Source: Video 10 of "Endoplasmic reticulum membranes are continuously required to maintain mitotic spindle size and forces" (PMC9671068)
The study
The authors microinject proteins into living syncytial Drosophila embryos, where many nuclei divide in a shared cytoplasm, to perturb the endoplasmic reticulum (ER) during mitosis and ask whether it matters for the spindle and the nuclei. The perturbing reagent is cytATL, the cytoplasmic domain of the ER membrane-fusion protein atlastin, used as a dominant negative against ER membrane fusion.

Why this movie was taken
It compares nuclei released from a metaphase arrest. Embryos were arrested in division cycle 10 with dominant-negative UbcH10 C114S (about 5 min), injected with buffer (left panel) or cytATL (right panel), left for 10 min, then injected with wild-type UbcH10 to release the arrest. Green: ERsp-EYFP–KDEL, a marker of the ER. Red: H2B–mRFP1, chromosomes. Spindle microtubules are not labelled. Spinning disk confocal, one frame every 30 s; printed clock (min:s) runs from 00:00 to 05:00, relative to the wild-type UbcH10 injection. Scale bar 10 µm.

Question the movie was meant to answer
After release from the arrest, how do the chromosomes, nuclei and ER behave in cytATL-injected embryos compared with buffer-injected ones?

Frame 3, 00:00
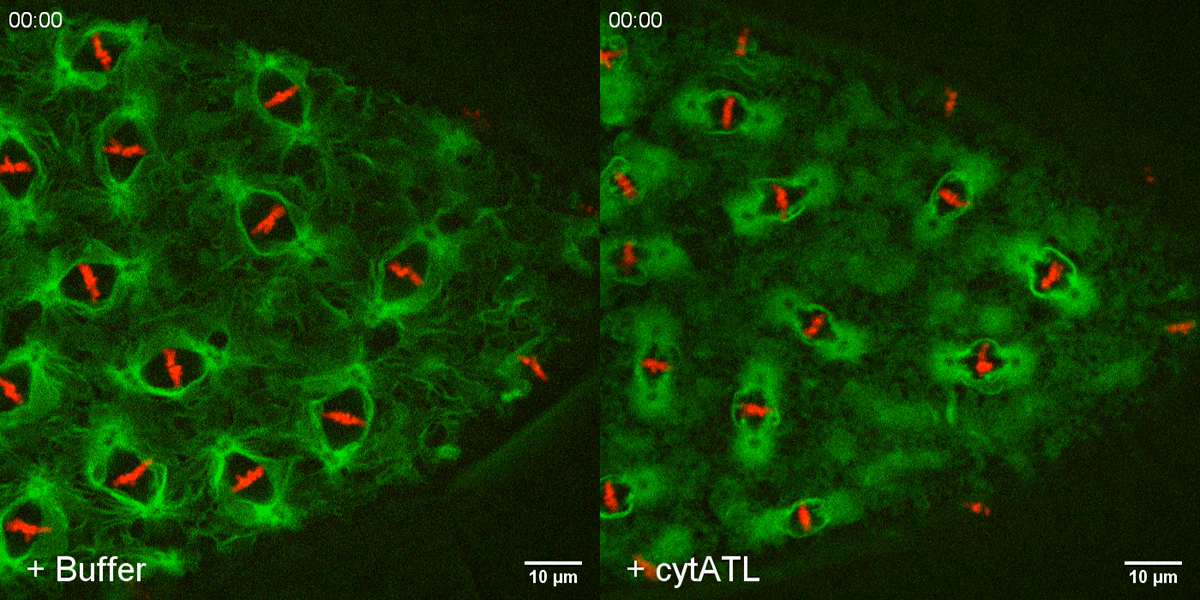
These early fly embryos are syncytial: nuclei divide almost in step in one shared cytoplasm, without cytokinesis. Their mitosis is semi-closed, so the nuclear envelope opens mainly at the poles while ER membranes wrap the spindle. Atlastin fuses ER tubules into a network, and cytATL should block that fusion. Dominant-negative UbcH10 holds the embryos in metaphase because the APC/C cannot get cyclin B and securin destroyed. Wild-type UbcH10 should restore this, letting sisters separate and nuclei re-form. The experiment asks whether those steps still work when the ER is disrupted.

Both embryos are still arrested: H2B marks single compact plates, with no separated sisters. In the buffer embryo, the ER marker outlines a roomy, ER-poor spindle region, gathers at both poles and extends long strands into the cytoplasm, as expected of a connected network drawn along astral microtubules. In the cytATL embryo, the ER has already changed: strands are largely replaced by granular haze, with diffuse clouds at the poles around small dark spots, probably centrosomes. A thin rim persists around many spindles, but the enclosed space is smaller and the plates look shorter. That suggests smaller spindles, though microtubules are unlabelled. The plates still form, so the defect has not prevented chromosome alignment.

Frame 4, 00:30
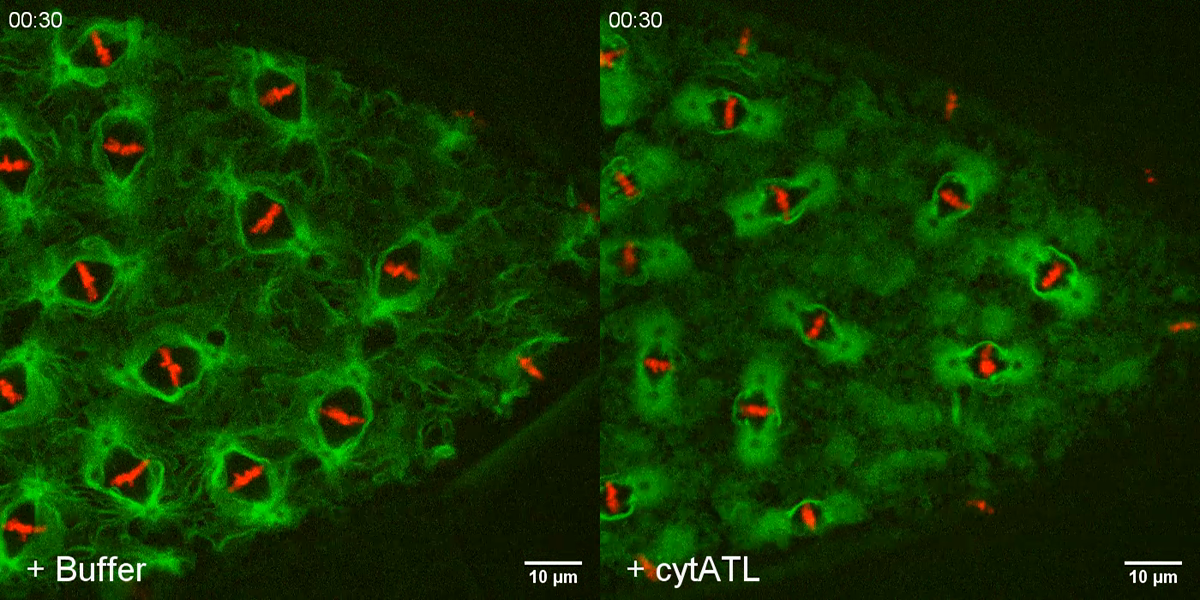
Neither embryo has entered anaphase 30 s after the wild-type UbcH10 injection: H2B still marks one compact plate in the middle of each spindle region, with no sister chromatids moving apart. This lag is expected, because the enzyme must spread from the injection site and the APC/C must then destroy enough securin and cyclin B before separase can cut cohesin. Which of these steps is limiting cannot be read from ER and chromosome markers.

The ER also keeps its metaphase arrangement. In the buffer embryo, membranes still enclose the spindles and gather at their poles, while the fine cytoplasmic strands bend and shift, so the network is mobile even though the chromosomes are held. In the cytATL embryo, the polar clouds and thin rims persist and long strands have not returned, so the ER defect is stable over this interval. With both embryos still at metaphase, any difference in chromosome separation has yet to be tested.

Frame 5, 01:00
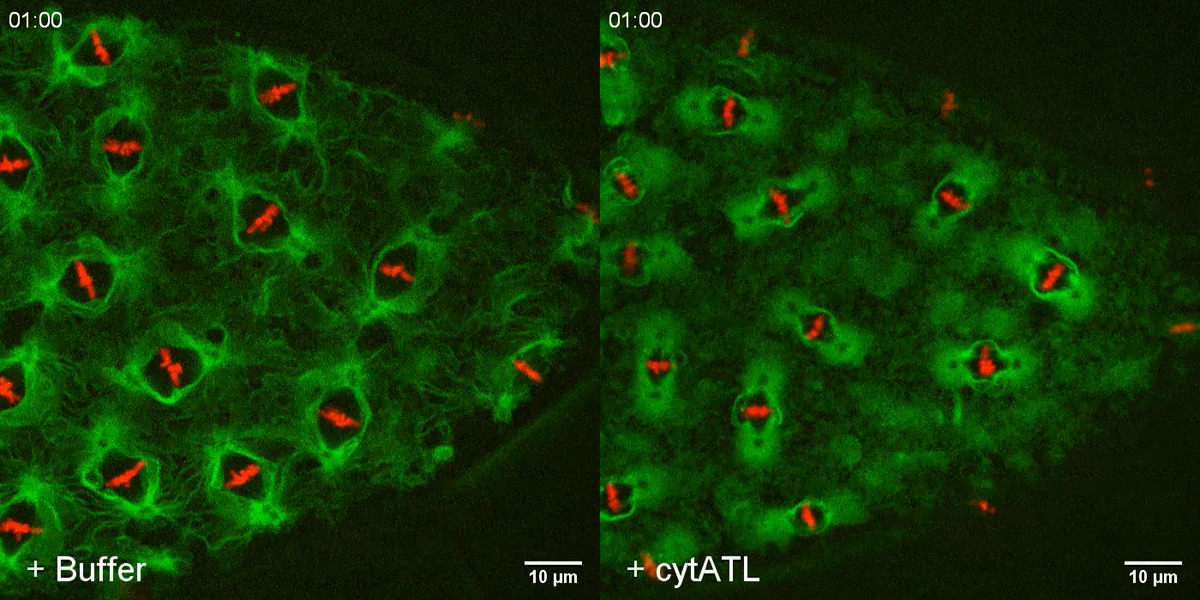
Both embryos remain in metaphase a minute after wild-type UbcH10 was injected. Every H2B plate that can be followed is still single, and no sister chromatids are moving poleward, so cohesin probably still holds them together against spindle pull. Because the delay is shared, it does not yet point to an effect of cytATL; the APC/C has probably not yet destroyed enough securin and cyclin B in either embryo.

The ER also keeps its mitotic form. In the buffer embryo, the spindle envelopes and polar accumulations hold their shape while the strands between spindles rearrange. Near the embryo's edge, one spindle's envelope and pole become clearer, more likely because it shifted into the focal plane than because membrane was newly assembled. In the cytATL embryo, the polar clouds, dark central spots and thin rims are essentially unchanged, with no sign of the network recovering.

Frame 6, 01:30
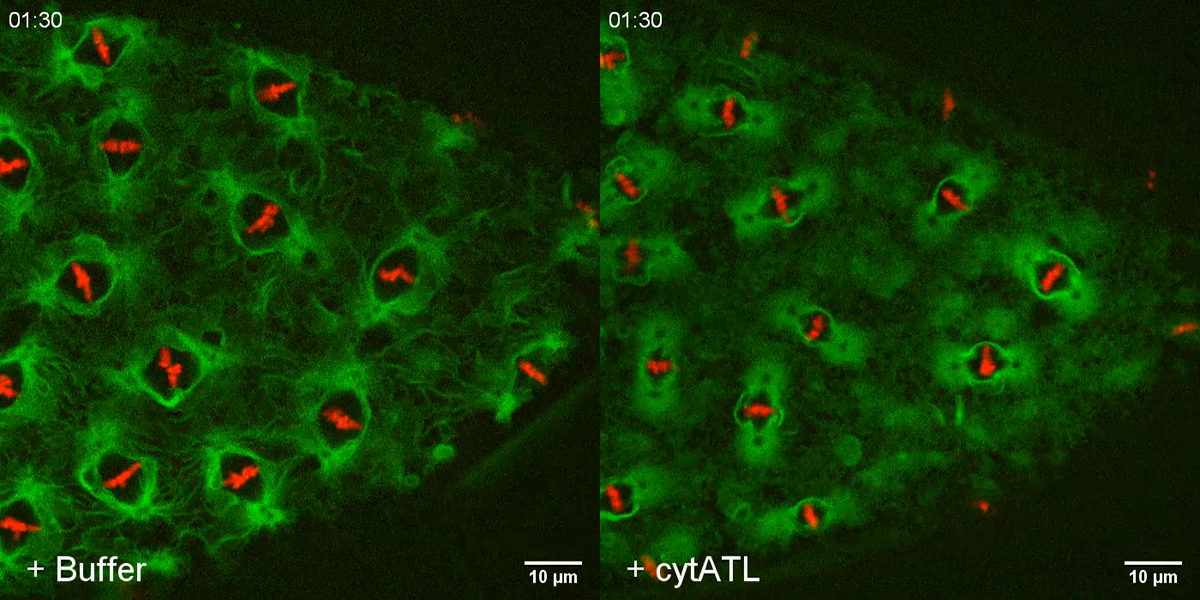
Both embryos are still in metaphase 90 s after wild-type UbcH10 was injected. H2B still marks one plate midway between the poles of each spindle that can be followed, with no sister chromatids moving apart, so APC/C activity has probably not yet brought securin and cyclin B low enough for anaphase. The wait remains shared, and so says nothing yet about cytATL.

In the buffer embryo, the plates stay slightly kinked and shift only a little, as expected of chromosomes held under opposing pulls. The ER still encloses the spindles, while strands between them move; several now converge on a pole of the spindle near the embryo's edge, perhaps along astral microtubules. In the cytATL embryo, rims change shape slightly around a few spindles, but the polar clouds persist and no strand network returns. Release has not visibly reorganised the ER in either embryo.

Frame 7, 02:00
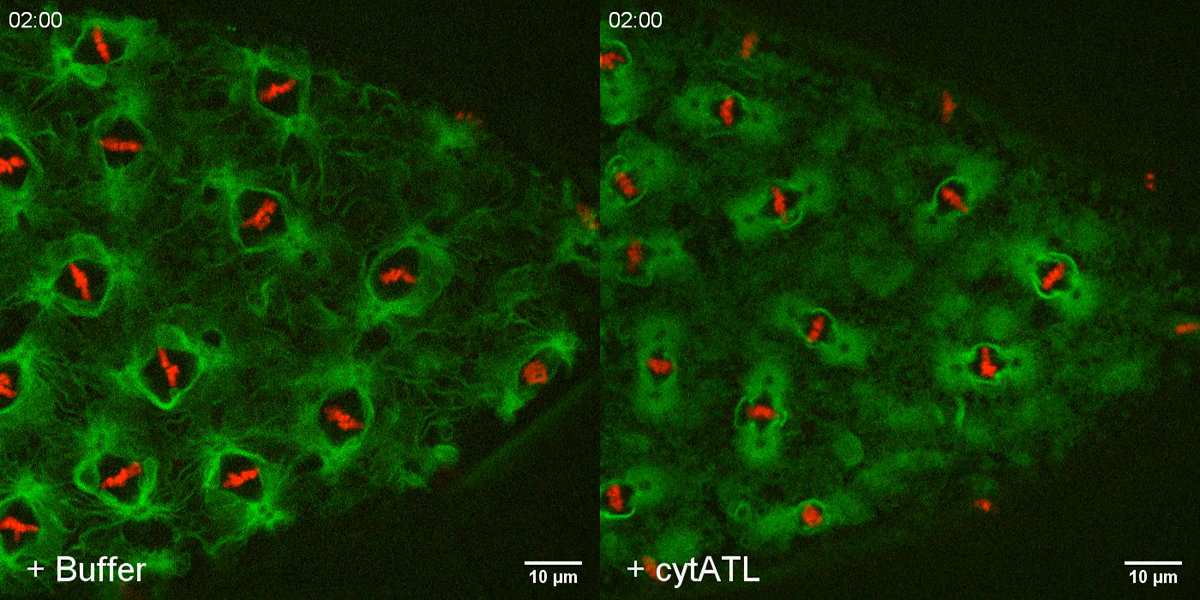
Most spindles in both embryos are still in metaphase two minutes after wild-type UbcH10 was injected, but the first chromosome change appears near the embryo edges. In the buffer embryo, the edge plate has broadened along its spindle axis from a narrow bar into a wider, dimmer patch with a faint centre. Its sisters may be starting to part, as expected if securin and cyclin B have fallen far enough there first. A plate turning face-on would also look ring-like, although both ER-rich poles remain in view, which argues against a large tilt. In the cytATL embryo, one plate near the lower edge has also become rounder, without resolved sisters, so neither case is yet proof of anaphase.

Around the buffer embryo's edge spindle, ER strands fan more clearly from one pole, perhaps along astral microtubules. Elsewhere the buffer network still shifts around held plates, and the cytATL embryo's polar clouds and rims persist.

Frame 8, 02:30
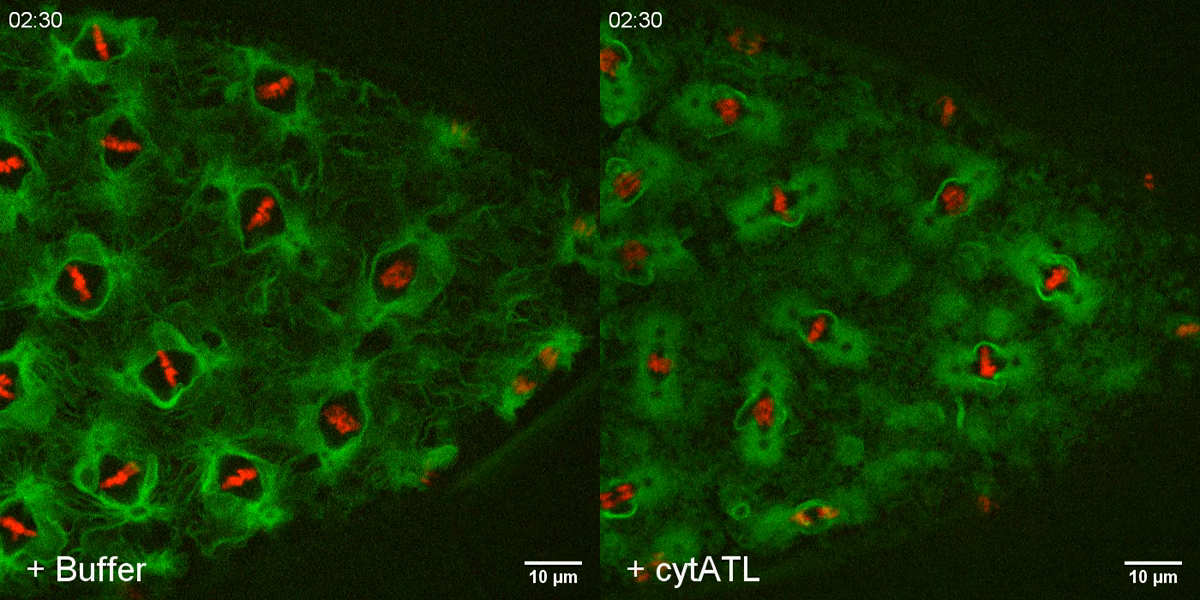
Anaphase has begun in both embryos, so APC/C activity is now high enough for separase to cut cohesin in some spindles. In the buffer embryo, the edge spindle's H2B patch has resolved into two masses moving toward opposite ER-rich poles. In the cytATL embryo, the lower-edge plate has likewise split within its elongated ER rim. This confirms that both rounded plates in the last note were entering anaphase. Dominant-negative atlastin therefore does not prevent sister separation from starting.

Anaphase is not simultaneous. Two buffer plates nearest the edge, and another near the upper edge, have thickened with faint gaps, while deeper ones remain compact. That order fits an activating signal spreading inward through the shared cytoplasm, probably the injected enzyme, the APC/C activity it restores, or both. In the cytATL embryo, about half the plates have loosened or begun to split, and many of these lie deep, while two plates near the tip are still compact. Activation there is therefore patchier and does not start from the tip. A different injection site, or faster spread, could explain this without any effect of cytATL.

The ER still differs: strands and broad envelopes with buffer, haze and thin rims with cytATL.

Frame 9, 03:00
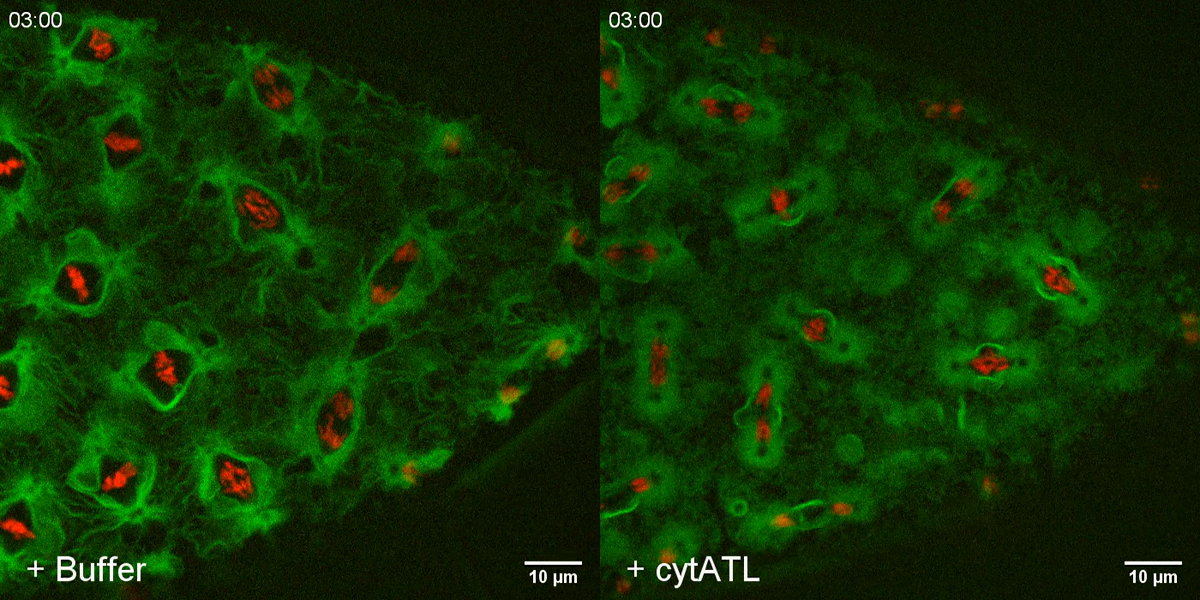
Anaphase is spreading inward through the buffer embryo, as expected if released APC/C activity travels through the shared cytoplasm. The two spindles behind the edge now have separate sister masses, and their neighbours have split or loosened, while several deeper plates remain compact. In the cytATL embryo, many plates have become clear pairs, several of them deep, while the two plates near the tip are only now opening and at least one central plate is still single. No inward wave is visible there. The front-running pairs in both embryos are now about 11 µm apart. Dominant-negative atlastin therefore permits poleward movement as well as sister separation, and shows no obvious slowing here, though the spindles started at different stages.

The ER behaves differently around this movement. Buffer envelopes elongate and narrow with the spindle but still enclose both masses. In several cytATL spindles, thin rims stay mainly around the midzone while chromosomes move to or beyond their ends, into the polar haze. That suggests a less complete enclosure, perhaps because membranes cannot fuse normally; whether it impairs nuclear re-formation remains untested.

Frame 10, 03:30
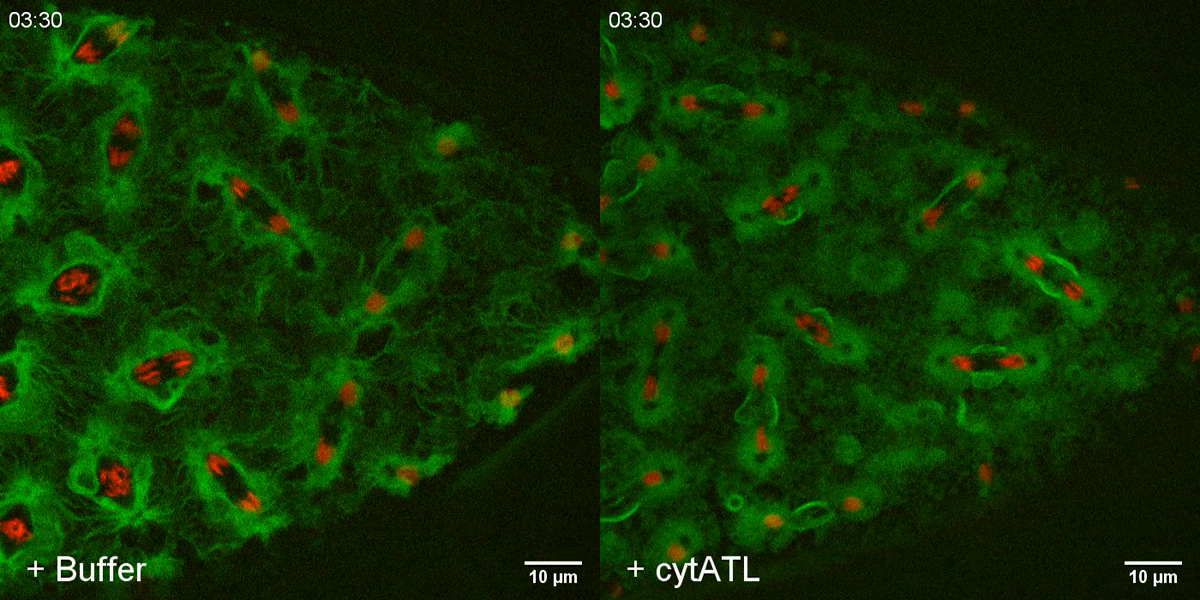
Most spindles in both embryos are now pulling sister chromatids apart, as expected once separase has cut cohesin. In the buffer embryo, several loosened plates have become pairs about 9 µm apart in 30 s, and the edge pairs have reached about 13 µm. Deeper plates are only now opening, and one young pair shows parallel trailing chromosome arms, so the wave is still moving inward. In the cytATL embryo, fresh pairs reach 8–9 µm over the same interval and the leading pair is about 14 µm apart. Chromosome movement, probably a mix of pulling toward the poles and spindle elongation, therefore looks no slower in most spindles when atlastin is blocked. One central cytATL pair that had loosened a frame ago is only about 4.5 µm apart, against about 7 µm in a buffer pair that loosened in the same interval, so a few may lag.

The enclosure contrast is strengthening. Buffer ER stretches into narrow sleeves that still reach both masses. In cytATL spindles, rims bow around the midzone, leaving the masses at or beyond their ends in diffuse haze. The leading masses have rounded and compacted in both embryos, but neither yet shows a resolved new nuclear rim.

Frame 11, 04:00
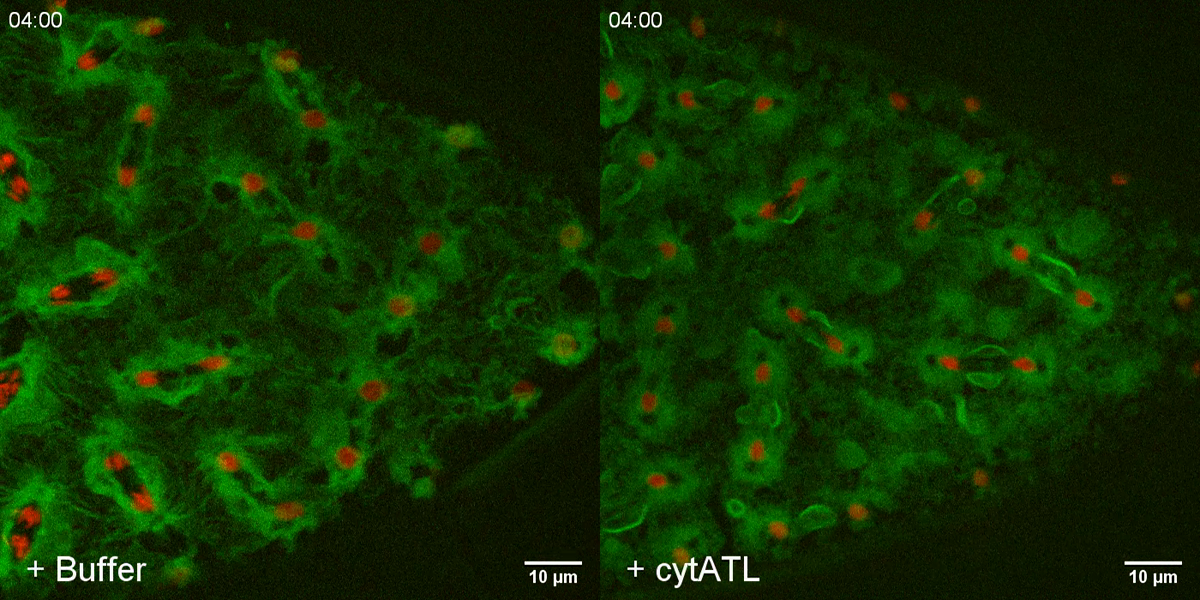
The earliest buffer spindles are passing from anaphase into telophase. Their H2B masses stop moving apart at about 12–13 µm, then become rounder, broader (about 4 µm) and dimmer, as expected when chromosomes decondense and a resealed envelope begins importing protein, although import is not measured here. Several of these masses fill ER-poor discs set in a thicker ER halo, and one at the edge shows H2B itself as a hollow ring, probably chromatin lining a new nucleus. Deeper spindles are still finishing anaphase, with some masses tapering toward the midzone.

The cytATL chromosomes travel as far: several pairs go from 8–10 to 13–14 µm in 30 s. Yet their masses stay small (about 3 µm) and compact, including the leading lower-edge pair, which was already near full separation a frame ago. This is the first hint that nuclear re-formation, rather than segregation, suffers, although these masses were already somewhat smaller in anaphase. Their rims remain as bowed or closed pieces in the midzone. A softer ER halo also surrounds each mass in focus, so membrane reaches the chromatin, but whether it closes into an envelope cannot be seen. A short telophase delay could still explain the difference.

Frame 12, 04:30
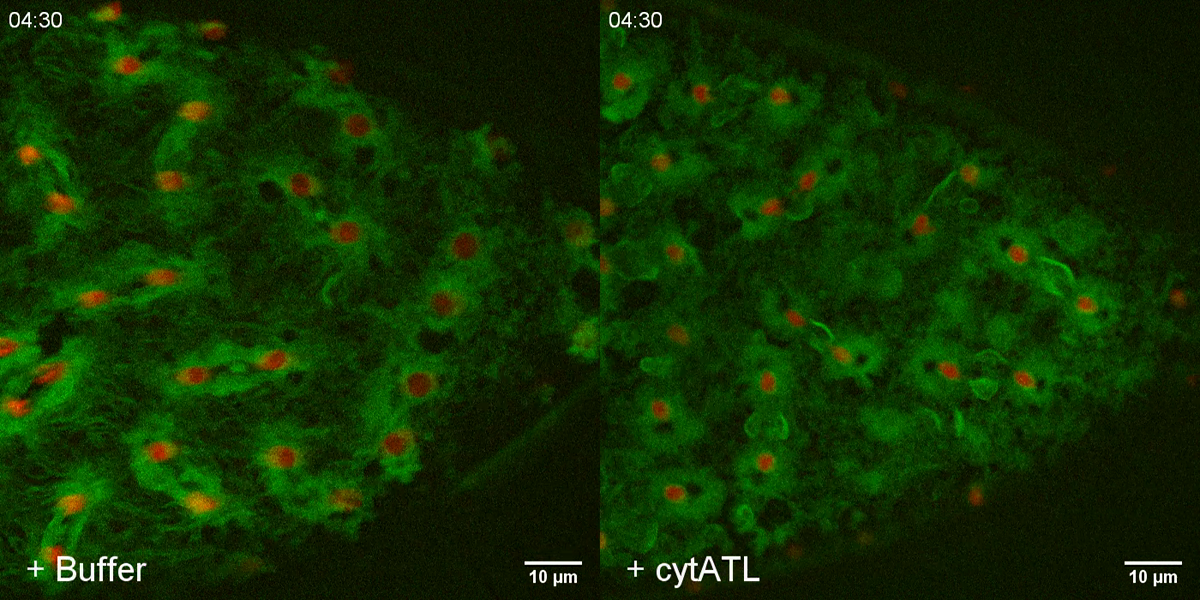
The buffer embryo is building new nuclei as mitotic exit spreads inward. Near the edge, H2B masses have become smooth, dim discs that grew from about 4 to nearly 5 µm, consistent with chromatin decondensing inside resealed envelopes. Deeper pairs finish anaphase, going from about 8 to 12 µm apart, while ER closes into their spindle interiors. Nuclei and ER together also move up to about 8 µm toward the edge, but less at the edge itself. That suggests cytoplasmic flow rather than simple drift, probably part of normal mitotic exit, since nuclei are known to move collectively along the embryo after anaphase from cycle 10 (PMC3813724).

The cytATL masses remain about 3 µm and fade little. Pairs that split by 03:00 have had as long as the buffer pairs that are now nearly 5 µm discs, so a late start does not explain the difference and impaired nuclear re-formation becomes more likely. Many masses in focus now sit in small ER-poor discs, some bounded by a thin ER rim. Membrane therefore gathers at the chromatin, and the fault may lie in sealing or expansion. ER-poor spots at the poles have widened from about 1.3 to 2 µm, probably as centrosomes or asters grow. Two central pairs gain only 1–2 µm, to about 8 and 10 µm, so equal travel may not hold for every spindle, though tilt could shorten them. Midzone rims draw away from the daughters as arcs and closed, chromatin-free profiles.

